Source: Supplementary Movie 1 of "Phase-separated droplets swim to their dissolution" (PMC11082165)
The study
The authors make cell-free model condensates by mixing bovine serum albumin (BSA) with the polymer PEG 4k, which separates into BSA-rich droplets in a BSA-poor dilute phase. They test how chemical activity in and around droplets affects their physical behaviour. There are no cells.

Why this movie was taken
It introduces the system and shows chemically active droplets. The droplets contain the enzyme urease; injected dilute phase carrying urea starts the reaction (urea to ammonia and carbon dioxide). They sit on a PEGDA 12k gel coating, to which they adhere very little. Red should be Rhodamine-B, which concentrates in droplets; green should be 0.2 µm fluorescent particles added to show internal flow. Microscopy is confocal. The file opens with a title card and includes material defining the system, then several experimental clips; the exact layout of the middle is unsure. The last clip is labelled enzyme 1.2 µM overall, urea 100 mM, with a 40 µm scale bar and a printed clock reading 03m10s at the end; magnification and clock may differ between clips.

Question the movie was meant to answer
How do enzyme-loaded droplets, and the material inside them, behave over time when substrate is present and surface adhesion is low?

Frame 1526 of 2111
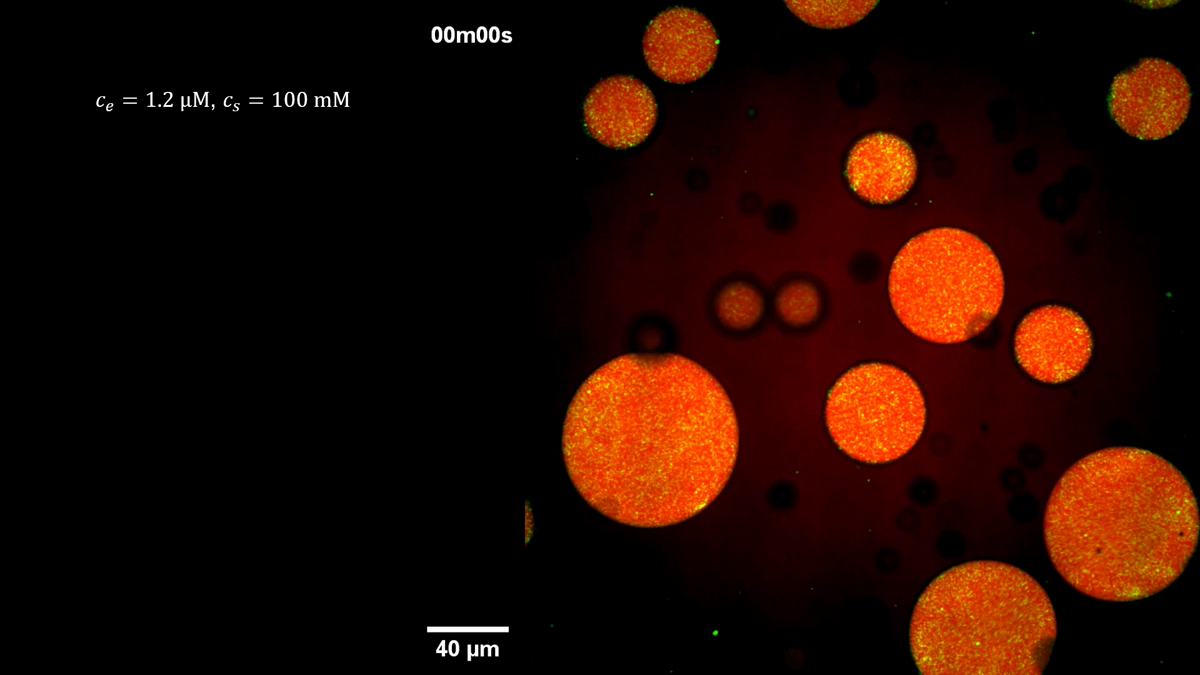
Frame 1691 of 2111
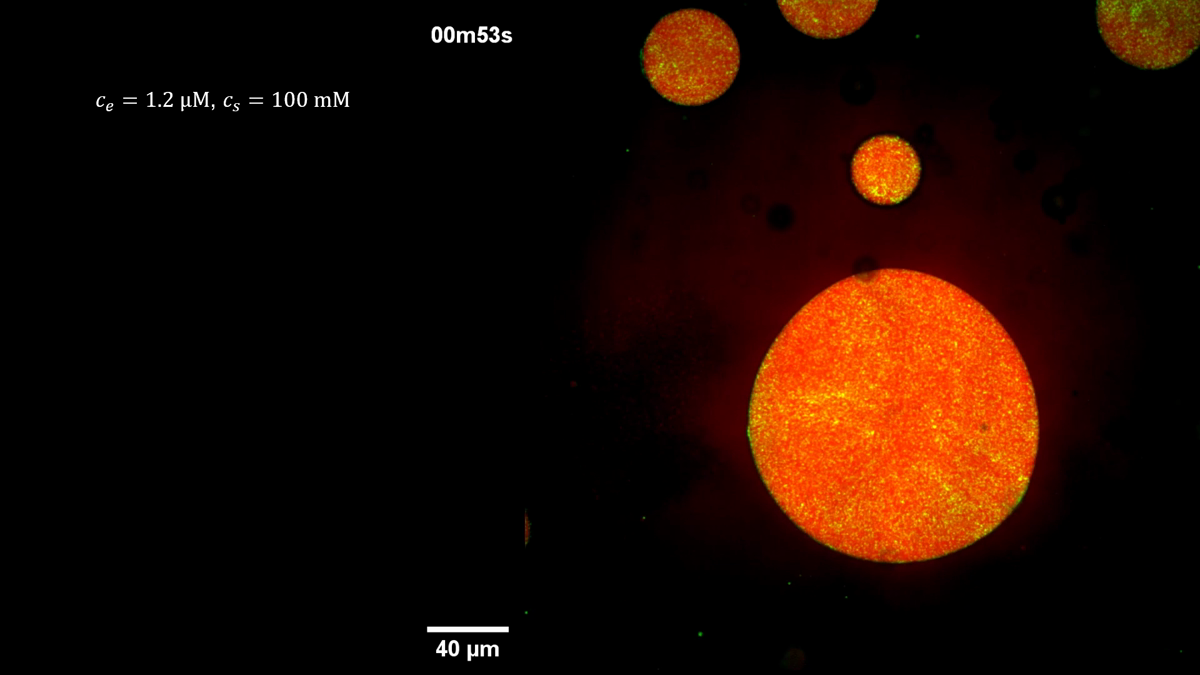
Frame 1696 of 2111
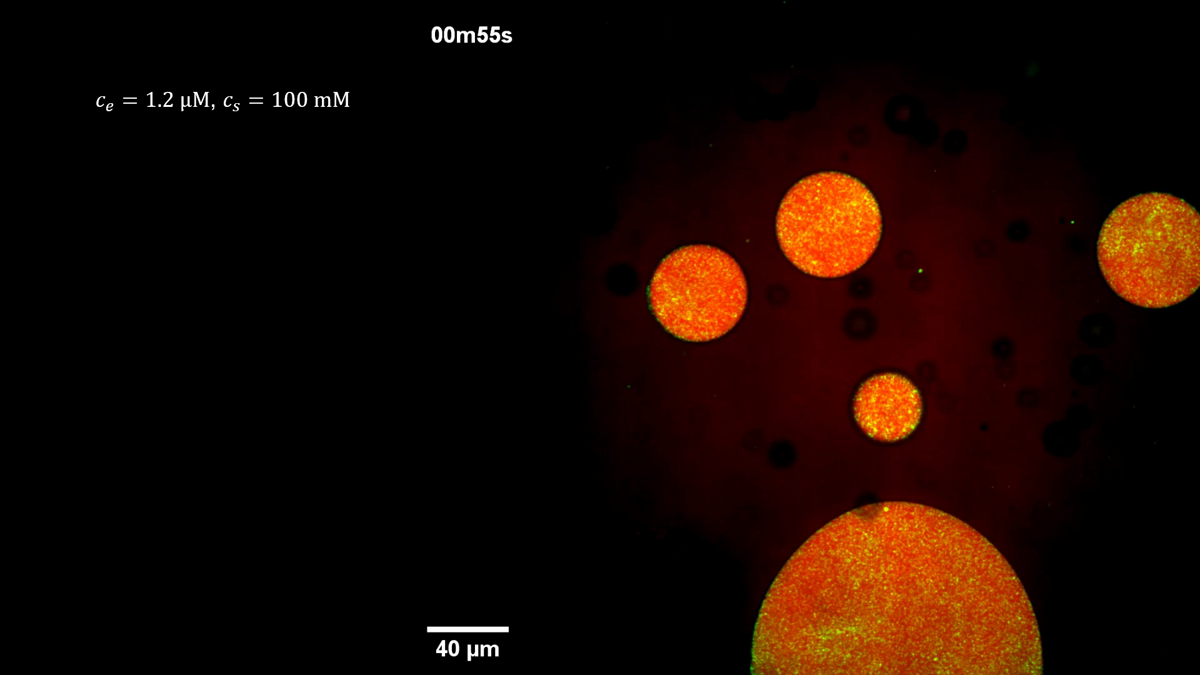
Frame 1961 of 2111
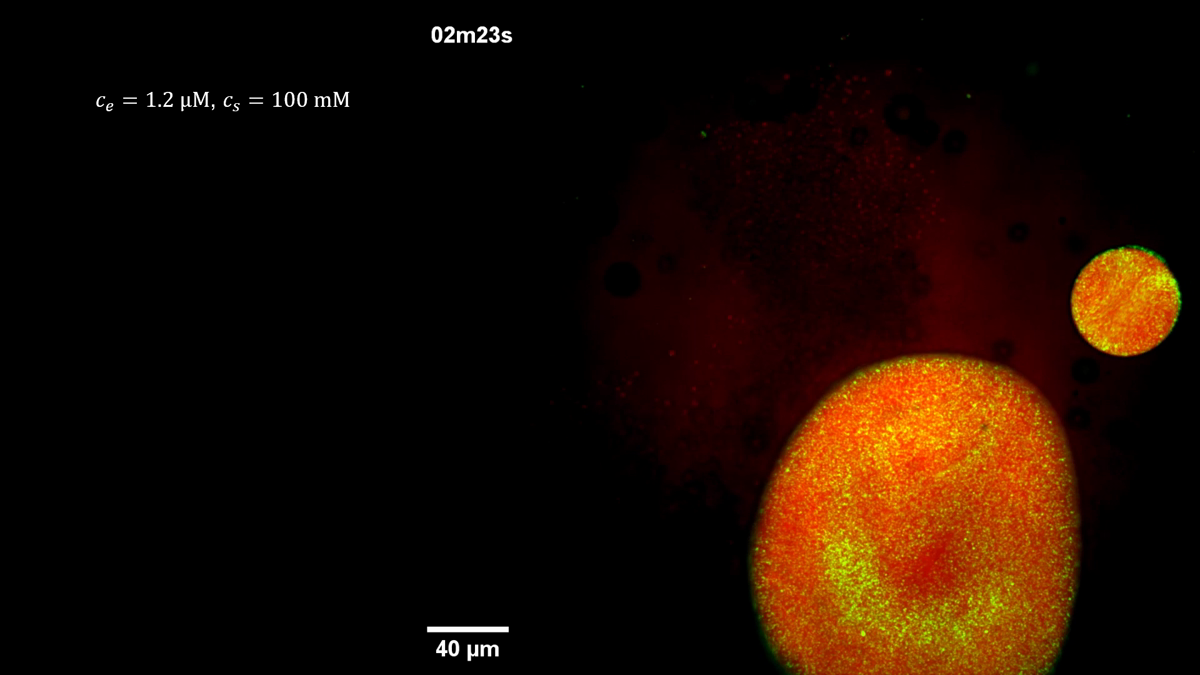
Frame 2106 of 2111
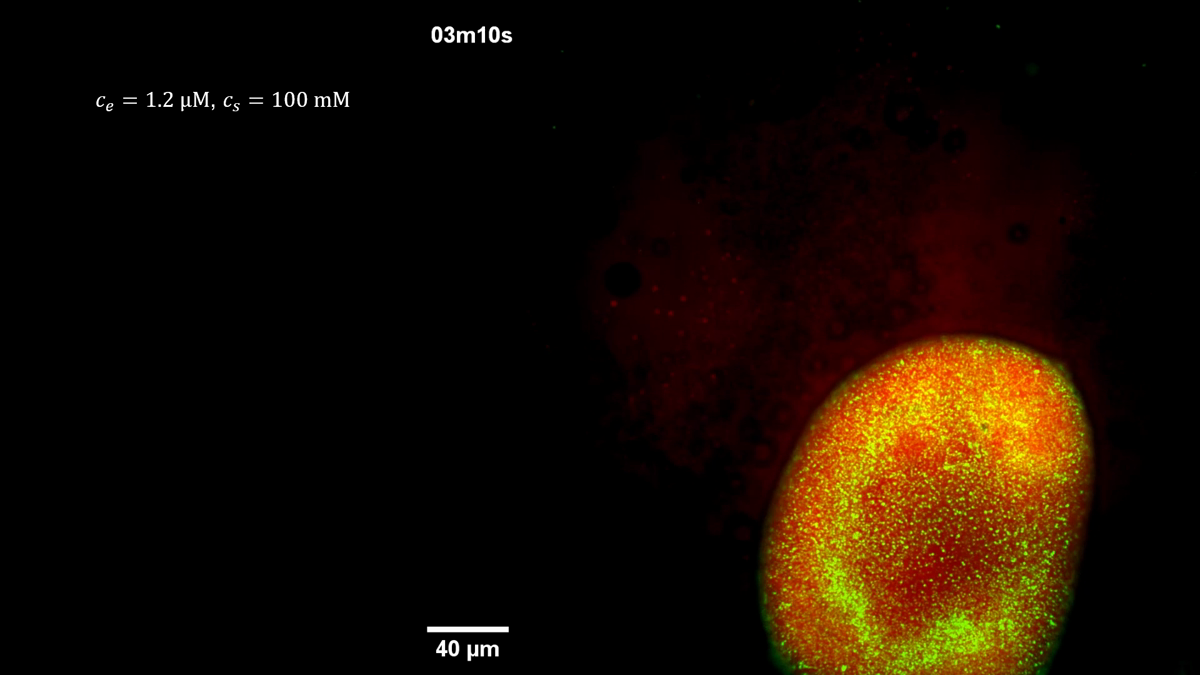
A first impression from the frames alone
Swimming droplets leave a Rhodamine-dim trail before specks are resolved. The dilute phase is already dim on the side the 86 µm droplet vacated by frames 1685-1691, and faint specks are clear there by about 1805. A second dim patch covers the 63 µm droplet's path by 1865, then fills with specks and dark mottling. Two trails following two paths argue against uneven illumination alone. The trail may be dilute phase stripped of dye by nucleating condensates too small to resolve, or light scattered by such condensates below the focal plane.

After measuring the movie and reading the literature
Dim droplet trails: real, probably microdroplet shadows
In one clip, two swimming protein droplets leave dark trails, but the darkness arrives together with the cloud of tiny droplets the authors already describe in the wake, and it may be shadow cast by those droplets rather than dye missing from the liquid.

First, what could not be done: no stack, transmitted light or separate protein signal exists, so the cause of the dark trail is untested. One test I could run, whether bright specks become dark discs, came out against my first account.

What is seen: when urease-loaded BSA droplets move across the non-stick gel in clip three, the liquid they leave turns dark in the Rhodamine channel on 2 of 2 paths examined. On the 63 µm droplet's path the signal falls from 47 to 25 in about 80 frames, while equally exposed liquid to the right stays at 42-46. Bleaching does not explain that.

The claim that darkness precedes the specks is not supported on either path. On the left, specks and dimming rise in the same frames, and specks are plain by 1661, before the stated 1805. On the second path, specks go from 2 to 7 to 13 as intensity goes from 46 to 44 to 40. The earliest dim tiles are only half textured (1 of 2, then 3 of 6), and one lower-left patch darkens with few resolved specks, so a very short lead remains possible.

Darkness deepens where specks are dense: tiles with nine or more fall to 0.47 of speck-free tiles by 1985. That fits two causes. Condensates below the focal plane could shadow the liquid; out-of-focus droplets already look dark in this clip, and isolated dark discs stay in place in S3 and clip 2. Or condensates could strip dye from the liquid. I favour shadows at about 55%, depletion at about 30%.

The pattern does not clearly repeat. Clips 1 and 2 contain wake specks without tile dimming. Movie S3 gives a deficit for speckled tiles by one measure (0.77-0.85) and none once tiles are matched for starting brightness. The passive movies are untestable at sheet level. The finding is therefore about two paths in one clip, not swimming droplets in general.

The underlying event is already in the paper: Movie S3 says new droplets condense in the wake, and Fig. 3d shows ammonia raising dilute-phase BSA, which suggests, as inference, supersaturation once the droplet leaves. Dimming is not mentioned in what I read. Other swimmers' trails are bright and micellar. What is left as new is small: a dense wake cloud looks dark, for a reason this movie cannot settle.

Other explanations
1. Dye/BSA depletion by nucleating condensates, about 30% as main cause. For: Rhodamine partitions strongly into condensates; dimming scales with speck density; tile means fall as much as medians, so specks in the plane do not return the signal. Against: that last point fits shadows too; specks in clips 1 and 2 do not dim their surroundings. ROI (190,330), about 10 peaks with median 41 -> 40, also speaks against it, but those are fewer specks than the 20-25 of the dim path, so it is weak.
2. Fading halo as the droplet recedes: contributes (mid-path starts at 72), but the upper path falls far below its own 46 plateau; about 5%.
3. Bleaching, illumination, focus drift: controls flat in clip three; about 5%. In S3 general fading is a serious confound.
4. Coalescence: left onset follows the fusion at about 1637-1649; second onset (about 1817) is around contact. Two events cannot exclude a role.

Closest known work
Nearest: PMC11082165 (source, opened): droplets condense in the wake (S3 caption). Left over: the dimming in clip three, of untested cause.
PMC9214524 (opened in passages): swimming oil droplets leave bright Nile Red micelle trails that diffuse; a chemical wake, but bright and without condensation.
PMC8179374 (opened in passages): enzyme-driven coacervate nucleation raises turbidity; no swimming or trail.
PMC8560906 (same system, opened by keyword only, no match): abstract reports pH gradients and flow.
PMC13159163: search result only, not opened.

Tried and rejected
Withdrawn from my first draft: 'repeats in S3 (48 -> 24) and clip 2 (24 -> 11)'. The S3 span crosses an apparent field shift (correlation collapses after 261; 92 px shift by 301), its mirror control also fell 25 -> 10, and brightness-matched tiles show no excess. In clip 2 one edge ROI fell 24 -> 11 and another 40 -> 28, but tiles show none. Also withdrawn: bright specks age into dark discs (fate test).
S3 disc width (10.0 vs 6.9 px) and correlation (0.80-0.86 vs 0.42-0.58 at lags 16-20) do not separate discs from gaps between specks; the isolated-disc test of a check replaces them. S3 301-frame tile results not used.
Edge width at 1925, about 60 px or 30 um, is too broad to decide against dye diffusion.
Large-droplet interior maps: separate dark centre, not used.

